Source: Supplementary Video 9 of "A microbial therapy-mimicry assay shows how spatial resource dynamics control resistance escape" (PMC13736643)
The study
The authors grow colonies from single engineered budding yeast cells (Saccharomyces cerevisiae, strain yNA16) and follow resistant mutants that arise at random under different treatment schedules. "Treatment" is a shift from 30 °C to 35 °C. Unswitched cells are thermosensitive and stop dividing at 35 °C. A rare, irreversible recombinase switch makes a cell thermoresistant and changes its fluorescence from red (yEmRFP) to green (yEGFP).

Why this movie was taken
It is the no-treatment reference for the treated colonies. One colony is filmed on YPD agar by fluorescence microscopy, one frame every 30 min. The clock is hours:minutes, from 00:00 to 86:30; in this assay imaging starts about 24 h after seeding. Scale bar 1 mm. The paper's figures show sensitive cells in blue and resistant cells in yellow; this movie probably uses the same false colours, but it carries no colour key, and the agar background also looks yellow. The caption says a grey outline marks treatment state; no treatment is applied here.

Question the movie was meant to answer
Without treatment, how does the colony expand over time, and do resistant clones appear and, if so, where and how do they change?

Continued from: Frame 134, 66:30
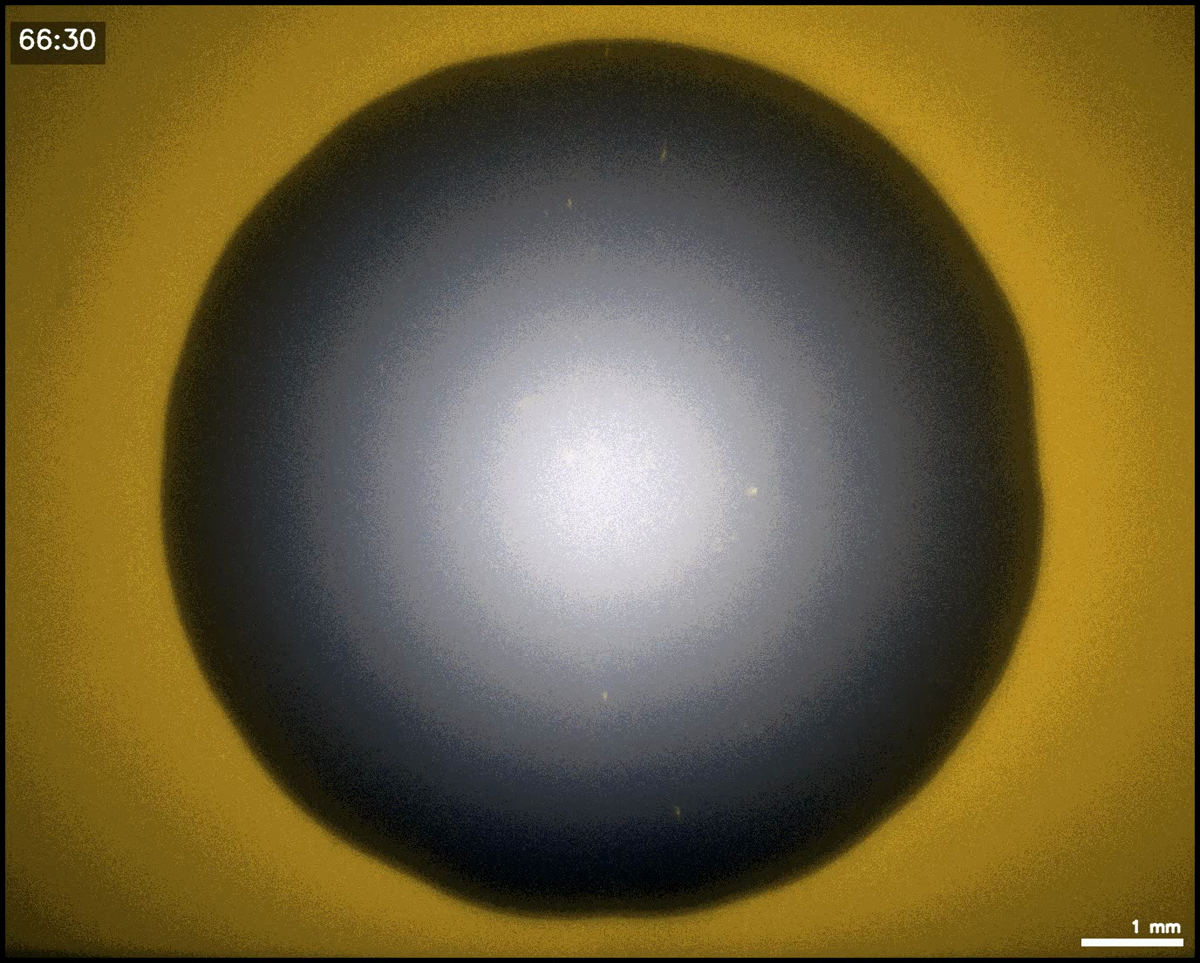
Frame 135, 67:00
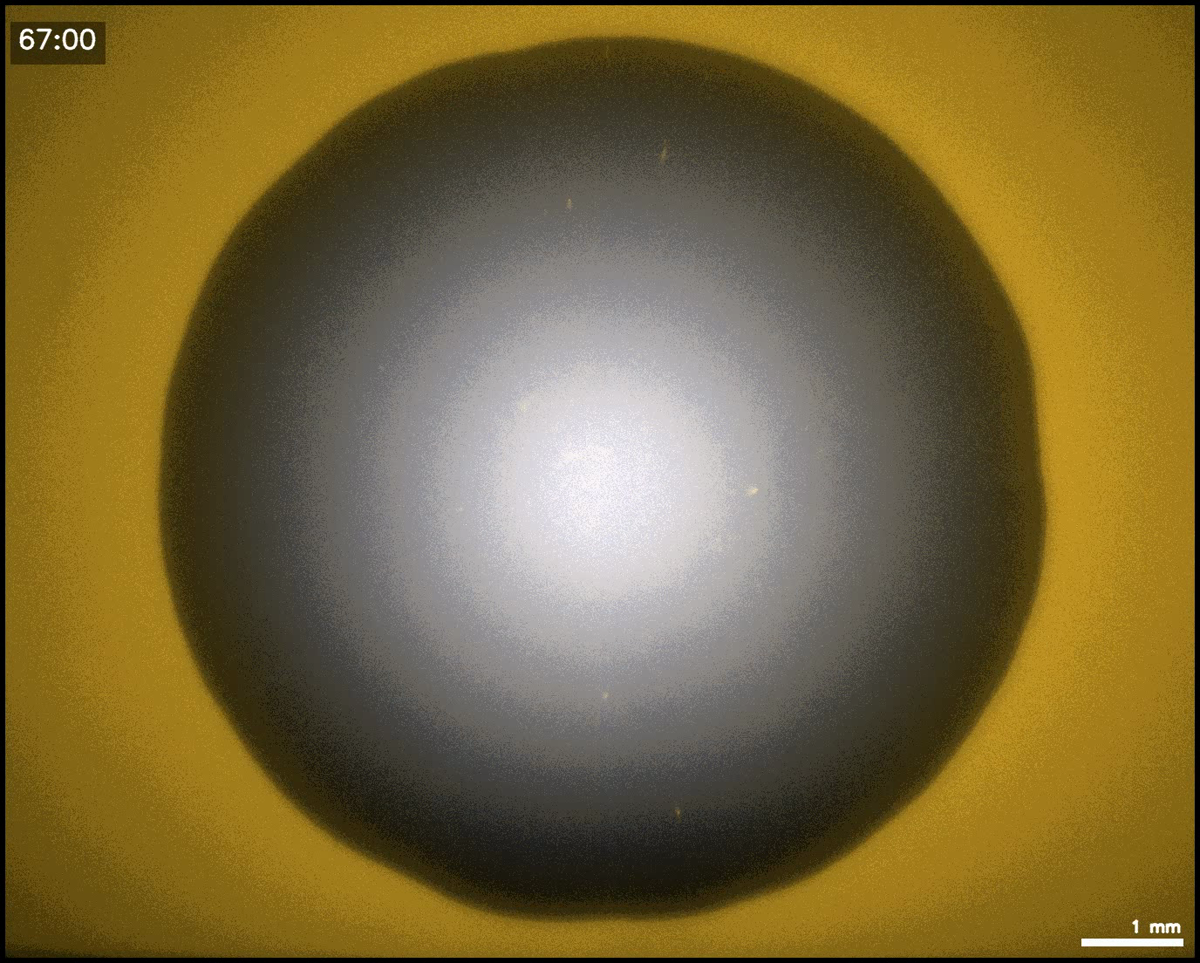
Rim cells keep budding the front outward by roughly 20–30 µm in this half hour, from about 4.37 to 4.40 mm. That is only a few cell widths and fits the earlier 45 µm/h, so the edge shows no new sign of nutrient limitation.

The sixth candidate clone is still faintly visible about 4.2 mm from the centre, in the same place, which makes random noise less likely. The front has moved slightly farther ahead, but one frame cannot show whether its descendants are being stranded or still reach open agar. The five older candidates hold their positions without enlarging, as expected for lineages hemmed in by living neighbours.

The dimmer outer colony gains a resistant-type cast almost everywhere at once, but the presumed yEmRFP signal does not fall. The agar had brightened half an hour earlier, so the dark parts of the picture are probably only catching up with that display change. Mass switching is very unlikely: the recombinase event is rare, and yEGFP would need time to accumulate.

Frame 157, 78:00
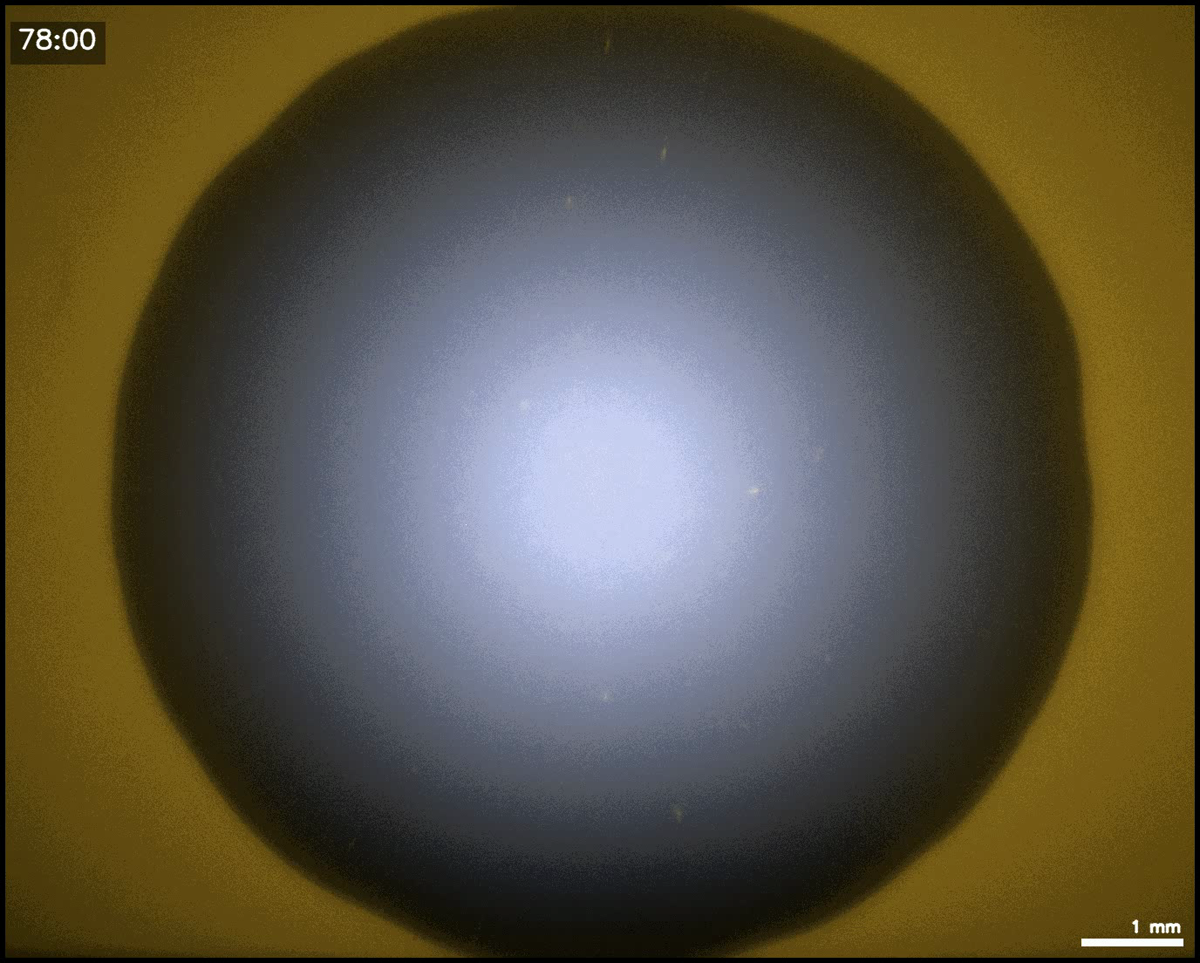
Two candidate clones now ride close to the edge, yet neither widens, so resistance still shows no advantage without heat. The bright part of the sixth candidate stays about 4.3 mm from the centre, some 0.55 mm behind the front, up from 0.1 mm. It has sharpened into a short radial mark, but from about 72:00 a very faint, thin trail continues outward from it toward the rim, as far as the field shows. Most of its cells are therefore stranded, while a few descendants may have kept pace. A seventh candidate shows on the far side by about 75:30 as a narrow radial trail, about 4.45–4.6 mm out, whose outer part lies only some 0.2 mm behind the front; by 78:00 it is longer.

Front growth slows gently. The radius rises from 4.40 to about 4.87 mm, roughly 43 µm/h, and area by about 22%, probably as more cells share the agar's nutrients.

The five older candidates creep outward by only a few cell widths without clear enlargement, although the fourth has a faint tail pointing outward. Their weaker, blurrier look at the end probably reflects focus or display, not loss of switched cells. Many fainter pale specks have also become visible in the interior; whether they are tiny switched clones or surface texture is unclear.

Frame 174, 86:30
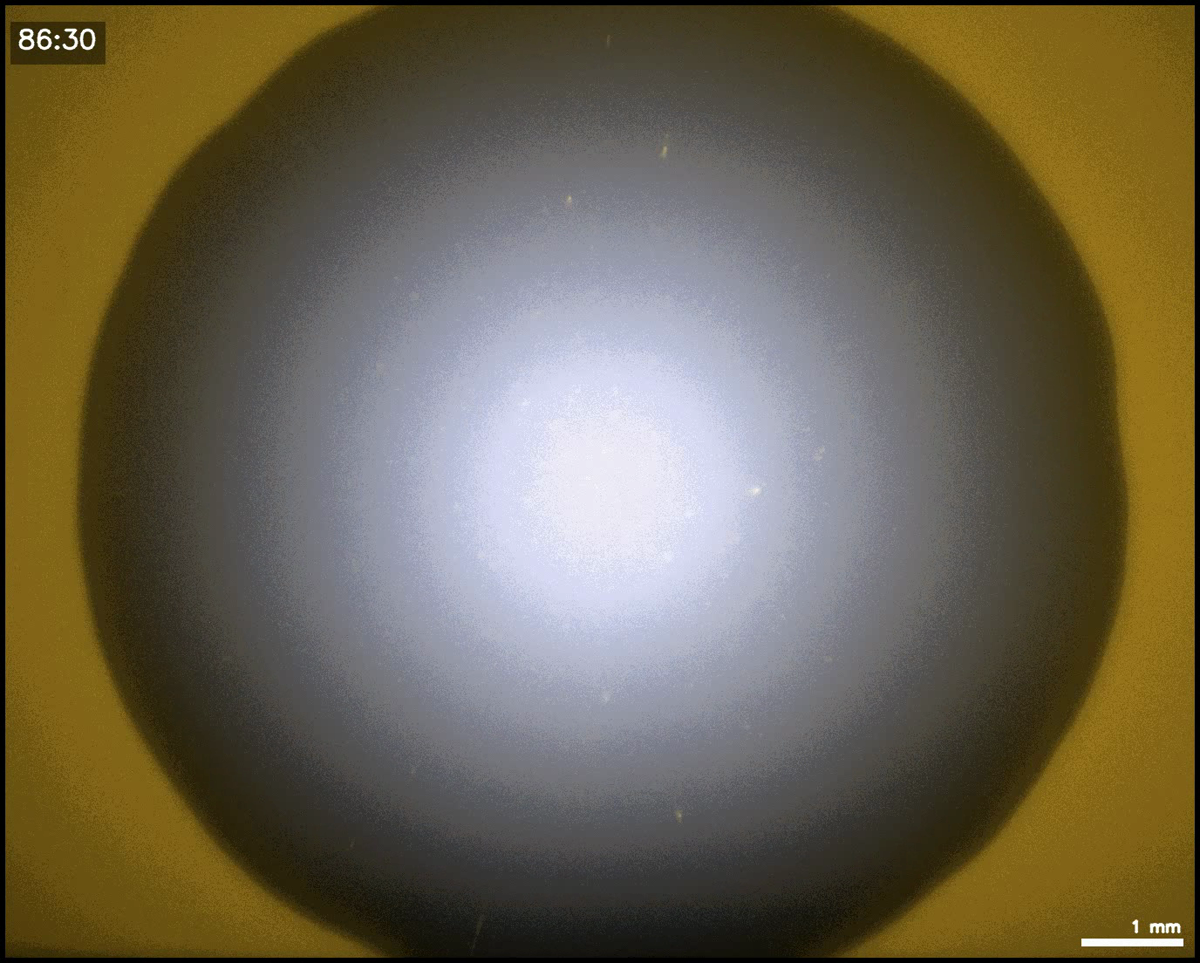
Sensitive rim cells carry the expansion to the end, leaving resistant lineages as isolated marks and no visible widening sectors. The radius rises from about 4.87 to 5.21 mm, roughly 40 µm/h, and area by about 15%. The front is only gently slower, perhaps because nutrients are depleting.

The six earlier candidates keep nearly the same distances from the centre. The sixth, now fainter, is probably about 0.85 mm behind the front, although the rim there has left the field; the thin trail beyond it was still visible near 82:30.

The seventh candidate strengthens and lengthens. Its narrow radial trail runs from roughly 4.4 mm out to the field limit, so it is at least 0.4 mm long. That length could represent ten hours or more at the front, longer than the others, yet it has not visibly widened, suggesting no strong growth advantage. Whether it still reaches open agar is unknown.

The paler colony fluctuates with the agar signal, so it does not show mass switching. Dozens of faint, pale specks persist in the interior, mostly within about 3 mm of the centre. Some could be small clones that switched behind the front, but most lack a clear resistant-type tint. Without heat, switching probably occurs repeatedly, but sensitive neighbours keep clones small.

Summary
A yeast colony spreads as non-motile cells bud into open agar. Here well-fed rim cells probably drove expansion: radius grew from about 0.5 mm (00:00) to 2.1 (23:30), 3.2 (43:00), 4.1 (61:30) and 5.2 mm (86:30). The front slowed gently from about 70 to 40 µm/h, perhaps as nutrients depleted, instead of accelerating as it would if all cells fed lateral spread. The centre brightened, consistent with a thickening dome, although exposure or display shifts make intensity unreliable. The circular rim became gently lobed by 48:00.

The recombinase switch makes a cell's descendants heritably resistant and yEGFP-positive. The first candidate clone emerged near 26:00, two more at about 35:30 and 38:30, two between 50:00 and 52:00, a sixth near 65:30 and a seventh by 75:30. The first two appeared deep behind the front; the others were first clear about 0.1–0.35 mm behind it. All stayed narrow. Unchecked sensitive neighbours probably took the open agar first. This matches other red-to-green switching yeast colonies, where patches ride the front until they lose contact and are trapped (PMC5059437).

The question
The movie answers the question partly. Expansion is clear: a near-circular colony spreads continuously and slows gradually (00:00, 23:30, 43:00, 61:30, 86:30). Resistant clones probably appear as small spots or short radial marks about 1.45 to 4.8 mm from the centre. They sharpen, and some lengthen along the radius, but they fall behind the front and form no visible widening sector; 43:00, 61:30 and 86:30 show this best. The exceptions are the seventh trail and a very faint trail beyond the sixth mark, which run to the field limit, so their fate is unknown.

No colour key is given, but the study's heat-treated colonies, shown with the same display, support the reading: spots with the resistant-type signal swell into large outgrowths while the sensitive front stalls. Small clones still escape detection. One colony cannot give switching rates.

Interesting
First, all six trackable marks creep outward, by roughly 0.05–0.1 mm from when they are first clear to the end. Interior growth or slow flow of the dome could push cells outward, but a magnification change of one or two per cent would look much the same. Confidence is high in the shift and low in its cause; fixed beads in agar and colony would test it.

Second, candidates become visible after the front passes: about 2–6 hours for the outer five and 11–13 hours for the inner two. yEGFP build-up, local division, haze at the rim or switching behind the front could explain this. Dozens of faint pale specks also emerge in the interior, increasingly from about 55:00, and might be very small late clones. Time-lapse from an induced switch, plus confocal sections, would separate these.

Third, a flattened rim stretch travels with the sensitive-signal streak from about 15:00 to at least 72:30, lagging by up to about 0.05–0.1 mm. A second, fainter trail also points to a lagging stretch of rim, and an intermittently treated colony of the study shows bright sensitive streaks along a scalloped rim. A slow-growing bright lineage could cause this, but so could a crease. The spot in the streak cannot, because the lag began before the front reached it. Confidence is moderate to high for persistence and low for cause. Picking and regrowing streak cells against neighbours, alongside height mapping, would distinguish heritable slow growth from surface shape.

